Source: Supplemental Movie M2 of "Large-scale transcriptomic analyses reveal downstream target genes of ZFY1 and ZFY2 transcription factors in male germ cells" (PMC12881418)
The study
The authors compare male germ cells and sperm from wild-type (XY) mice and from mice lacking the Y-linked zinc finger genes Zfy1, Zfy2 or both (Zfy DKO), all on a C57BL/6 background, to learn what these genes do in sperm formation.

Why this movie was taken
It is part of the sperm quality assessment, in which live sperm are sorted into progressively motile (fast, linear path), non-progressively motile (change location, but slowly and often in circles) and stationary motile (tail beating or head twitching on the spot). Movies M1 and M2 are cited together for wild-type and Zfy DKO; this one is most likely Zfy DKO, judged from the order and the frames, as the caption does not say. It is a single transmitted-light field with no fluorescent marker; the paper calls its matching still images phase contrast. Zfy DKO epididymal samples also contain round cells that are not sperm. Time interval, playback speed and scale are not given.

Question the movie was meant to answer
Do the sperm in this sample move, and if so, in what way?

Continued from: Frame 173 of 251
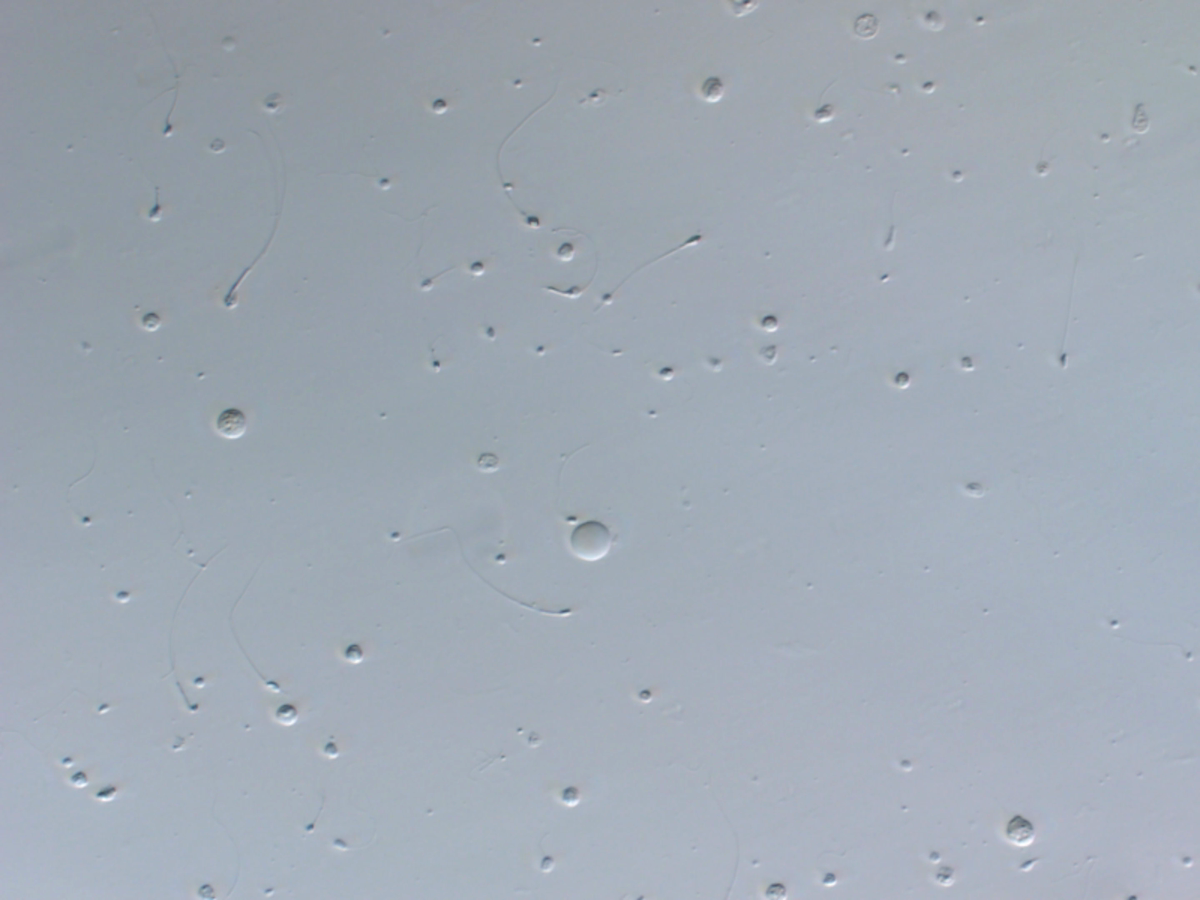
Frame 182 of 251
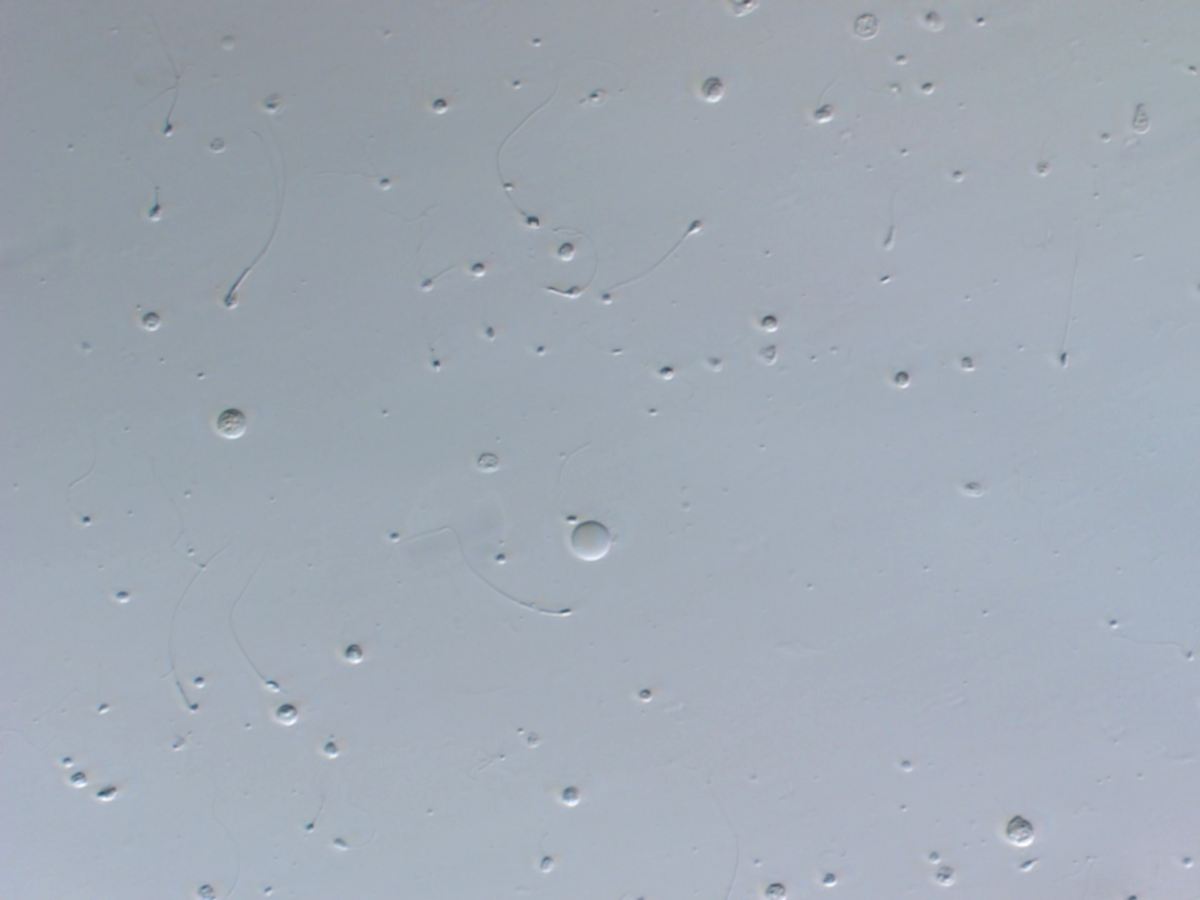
The active sperm keeps beating and, right at the start of this interval, switches its bending side again: the arches that bulged toward the looped neighbour give way to S-shapes whose curve behind the head bulges away from it. The flagellum folds into an S, straightens, folds again and reopens into a shallow bow. The head changes course with the switch, moving more steeply across the field, and ends more than half a head length farther on. As before, a half roll of a cell with a one-sided beat would account for the new bend and the new course together.

Two opposite curves along one free stretch of tail show different regions of the axoneme bending oppositely at once, as expected for a travelling wave. The extended postures are six and then three frames apart, which fits the three-frame rhythm.

The stub trailing past the round body is no longer visible, so the tail end has reached that body. The other clear flagella stay unbent, even the neighbour beside it.

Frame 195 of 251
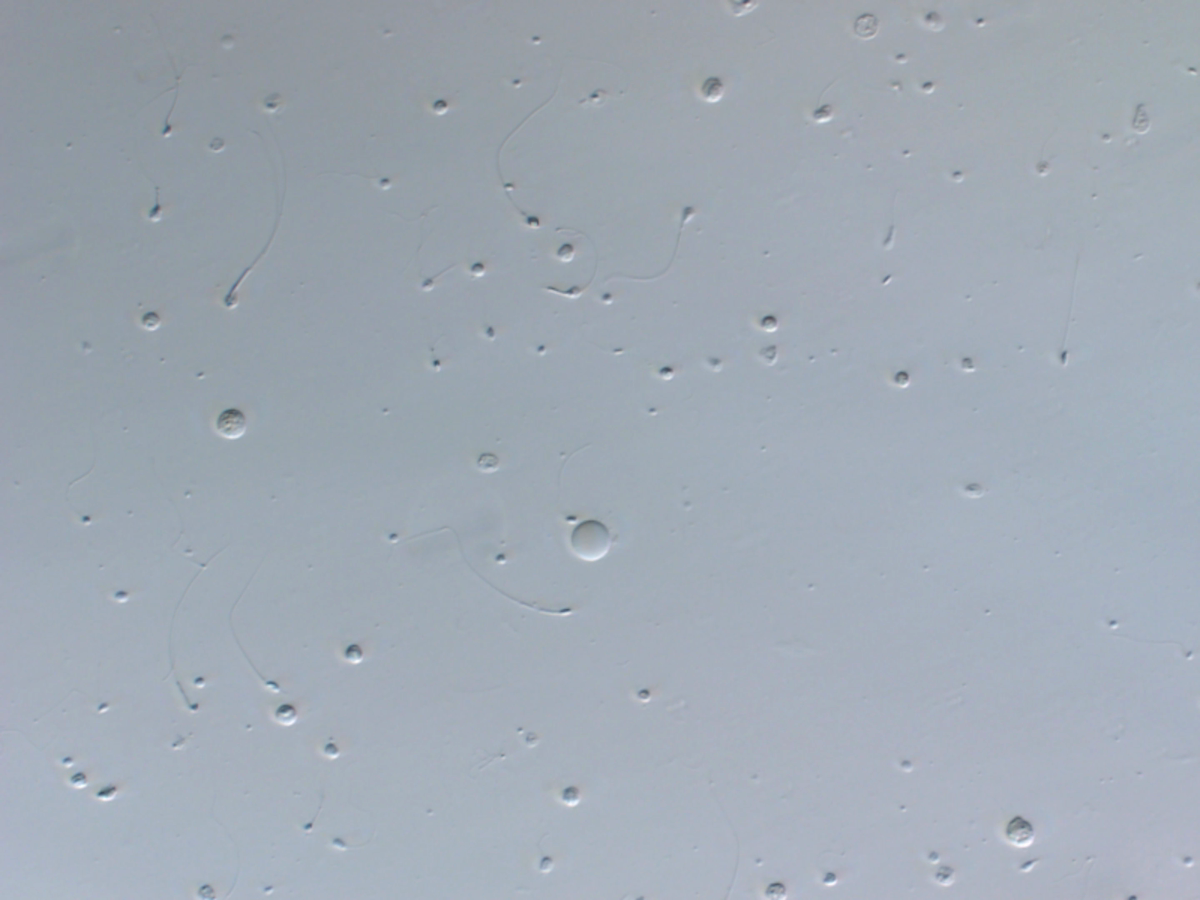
The active sperm is still beating, and the small round body does not clamp its tail. When the flagellum folds, its visible end lies about one body-width to the side of that body, next to the neighbour's looped flagellum; when it straightens, the end meets the body again. The tail end is evidently free to move there.

The axoneme makes S-shaped folds with opposite curves near the head and near the tail end, returns to almost straight eleven frames after the starting posture, then folds again. Between these, folded and extended shapes keep alternating about every three frames. All the bends behind the head bulge away from the looped neighbour, so the bias has not changed since the start of the last interval. The head is pulled back in the folds, but from one full extension to the next it gains around two thirds of a head length. Over a single stroke the motility looks stationary, while over several strokes it is a slow creep. The other clear flagella stay unbent.

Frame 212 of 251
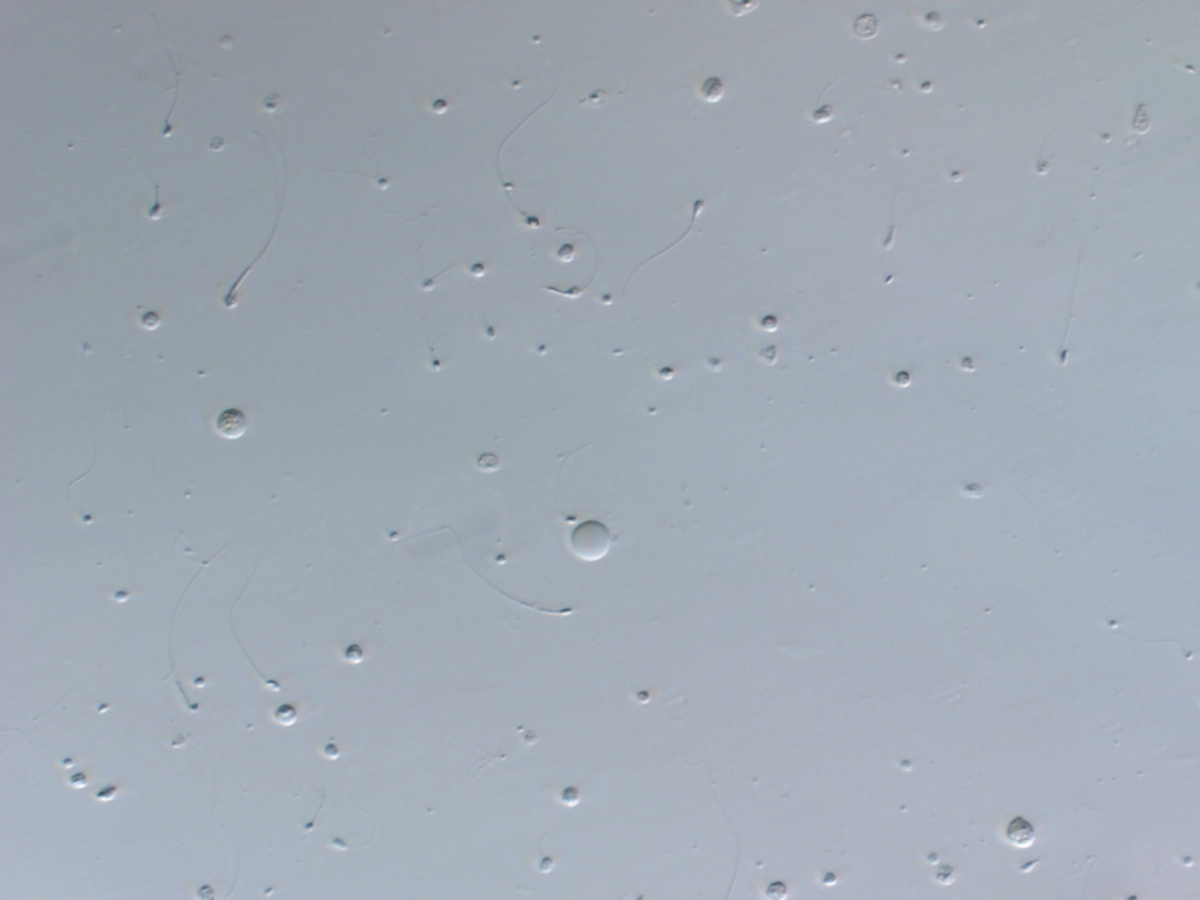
The active sperm is still beating with little progress per stroke. Its axoneme repeats the same cycle: an S-shaped fold closes into a deeper bend, then opens to full extension. Between extensions nine frames apart the head gains only about a third of a head length, one of the slower stretches so far. The tail end meets the round body when straight and shifts beside it in some folds, as before, and by the end it lies just to the forward side of that body, so the whole cell is still moving on.

The beat itself has not slowed. Deep folds recur at two- to three-frame intervals, as expected when a beat of about three frames is caught at slowly changing phases; this also explains why shapes exactly three frames apart can differ.

The head looks compact and paler in the folds and elongated at the extensions, which suggests that it tilts as part of each stroke. The bends keep bulging to one side throughout, so this rocking is not a full half roll.

The other clear flagella stay unbent.

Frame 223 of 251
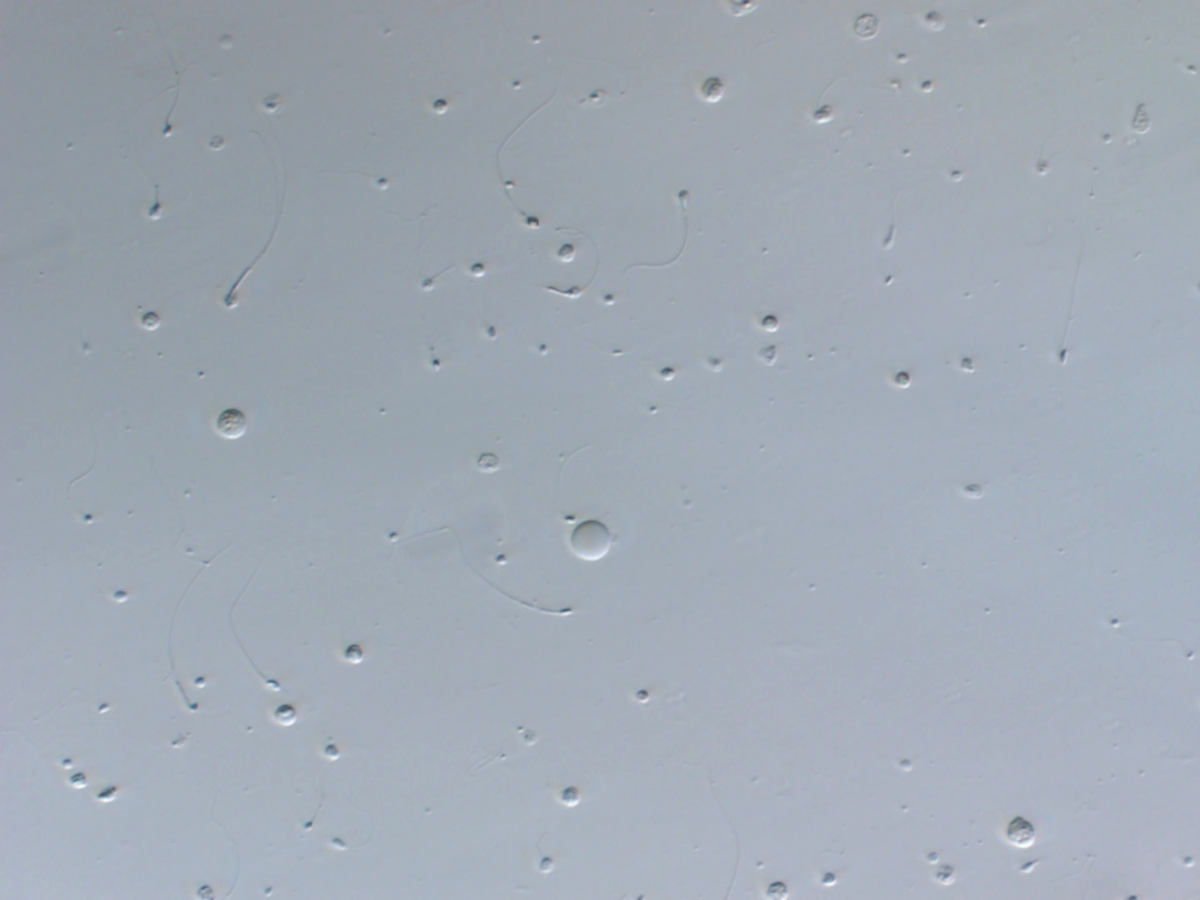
The active sperm is still beating and creeping outward. When matching postures are compared, the head lies about half a head length farther on: full extension returns after nine frames, and a J-shaped bend recurs with similar small gains. The stroke therefore gives a little net thrust, though far too little to count as progressive.

In the final J-shaped bend, the visible tail end lies well clear of the small round body and short of the neighbour's loop, while the head stays far out. A tail clamped at either place should instead pull the head back, so neither is a firm anchor; an unseen, out-of-focus tip could still drag on the glass. The visible flagellum, however, keeps nearly the same length whether bent or straight, which gives no sign of a hidden part moving in and out of view.

Similar bends recur three and six frames apart and extension after nine, which fits the beat of about three frames. The bends still bulge away from the looped neighbour. The other clear flagella remain unbent.

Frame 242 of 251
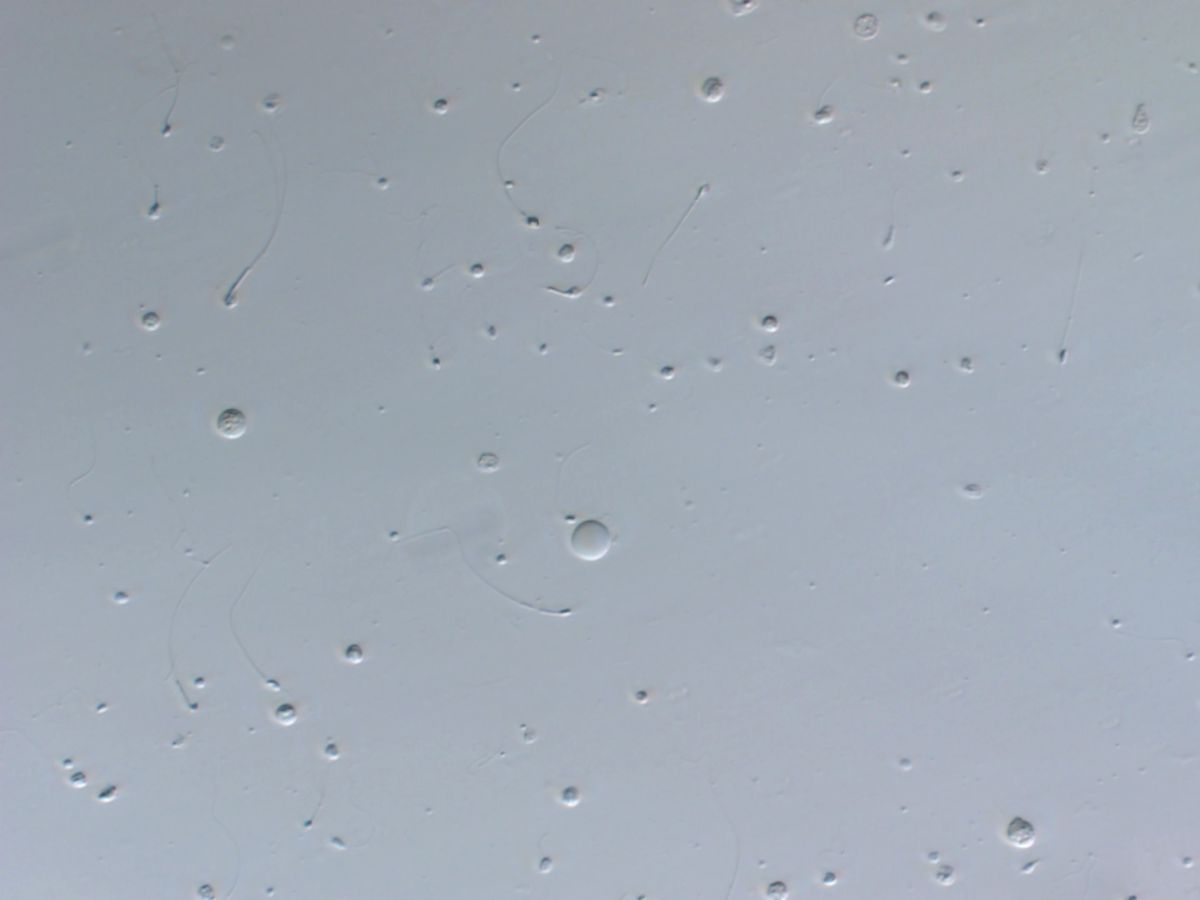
The active sperm is still beating, and it now draws its whole visible flagellum away from the small round body. At full extension the tail end used to meet that body; now it ends about three body-widths short of it while the head lies farther out, by nearly one head length since the start of the interval. Both ends have moved the same way, so this is thrust carrying the cell, not just a tail straightening. The round body is left behind. The visible tail is still much shorter than the longest neighbouring tails, so an out-of-focus end could be dragging, unless this flagellum is truly short.

The axoneme bends into a J, opens to a shallow S, returns to a J, then bows and straightens. Late in the interval, J-bends and straight shapes each return every three frames; across the whole interval the matching phase slips slowly, so the apparent period is slightly over three frames. A faster true beat could hide behind this sampling.

This is slow, non-progressive displacement. The other clear flagella remain unbent.

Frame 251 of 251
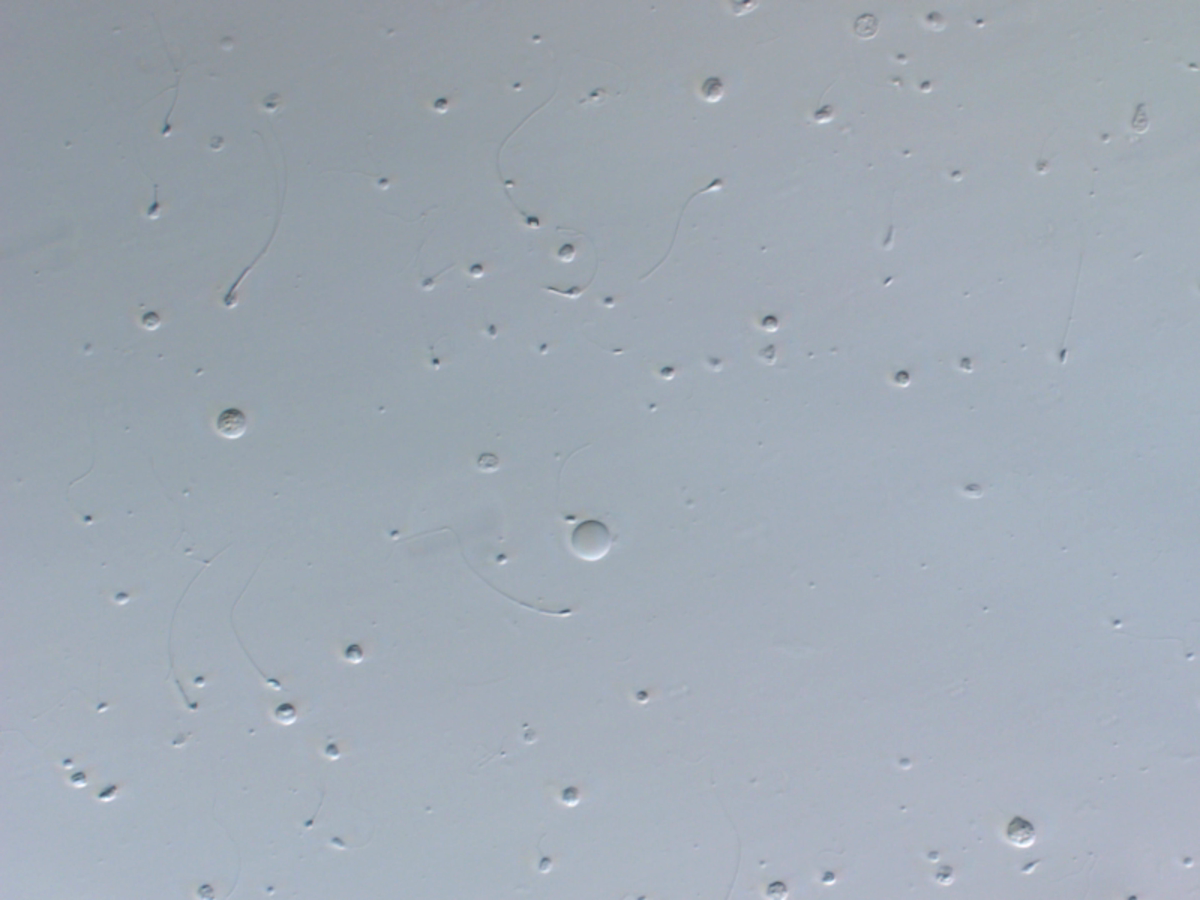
The active sperm is still beating as the movie ends, and it switches its bending side one last time. It passes through a J-bend and several nearly straight postures; at frame 248 the curve behind the head flips over to bulge toward the side of the looped neighbour, deepens into a fold and opens to an S, while the head swings outward onto a shallower course. The visible flagellum is clearly shorter only in the J-bend just before, so part of it probably leaves focus there, as a cell rolling in depth would show. In the deep fold the tail end is drawn toward the head and then returns, so that end is not clamped.

Over the movie, one sperm has a powered axoneme that beats without pause. It moves about ten head lengths along a zigzag whose course changes with the bending side, which makes it slow and non-progressive rather than purely stationary. None swims progressively, and the other clear flagella never visibly beat. That fits severely impaired motility, but one field cannot separate a Zfy-dependent defect from dead or stuck cells without the wild-type comparison.

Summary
A sperm swims when dynein slides the axoneme's microtubule doublets in alternation, sending bends along the flagellum. In this sample, mixed with many round cells, one sperm visibly does this. It beats without pause from frame 1 to 251, with similar shapes returning about every three frames (a faster true beat could hide behind this sampling), so its axoneme kept working motors and ATP.

It creeps forward almost throughout. The tail already slips past a small bead by about frame 33, swings clear of it at frame 80, and leaves a second round body behind by about frames 221–242, while both bodies stay put. The head advances about ten head lengths in all, at roughly 0.04–0.05 head lengths per frame once past the bead.

The beat is one-sided and the side switches: the bulge near the head lies toward the looped neighbour in frames 1–10, about 53–99, 144–173 and 248–251, and away from it in between. The other clear flagella keep their curves. Frame numbers are the only times available.

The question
Largely answered for this field. One sperm moves, and its slow change of location makes non-progressive motility the best class, although any single stroke looks stationary. No sperm swims progressively, and no other clearly visible flagellum beats. Faint or out-of-focus tails could be missed, so I cannot give a motile percentage.

The companion movie M1, presumably wild type, looks very different: many sperm beat and several cross the field along smooth tracks, covering about ten times more distance per frame if frame rate and magnification match. Earlier work found 1.0% motile sperm in Zfy1/2 double knockouts against 85.6% in wild type (PMC5287576), which this field resembles. Without a confirmed genotype, time scale or viability stain, it cannot show that ZFY loss caused the defect, or separate living sperm that cannot beat from dead or stuck ones.

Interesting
1. The active sperm's course changes with its bending side: the head path is shallow, about 20–30° across the field, when the bulge faces the looped neighbour, and steep, about 70°, when it faces away, giving a zigzag. Occasional half rolls of a cell with an asymmetric beat would flip both, as described in mouse sperm (PMC4354980). The link is clear; rolling itself is inferred, and a switch in waveform bias is the alternative. High-speed imaging that identifies which face of the head is up would decide.

2. Freedom does not speed it up: the pace is much the same before and after the tail leaves the bead (frame 80), and somewhat slower late in the movie. Weak thrust, or drag from the glass, may therefore limit it. Confidence is moderate. Deeper, non-stick chambers would test this.

3. The active sperm's visible length, head included, is about seven head lengths, clearly less than the longest neighbours, and is similar before and after several switches of side. A truly short flagellum is therefore plausible, though an out-of-focus tip is not excluded. Imaging through depth, then staining acetylated tubulin in the same cell, would decide.

4. An immotile sperm below the field's centre has a sharp tail kink that never relaxes (frames 1–251). This could mean a local structural break, or a rigor-like axoneme if ATP is lost. The fixed shape is clear; its cause is a guess. Electron microscopy, viability staining and ATP reactivation of demembranated sperm, compared with wild type, would separate these.

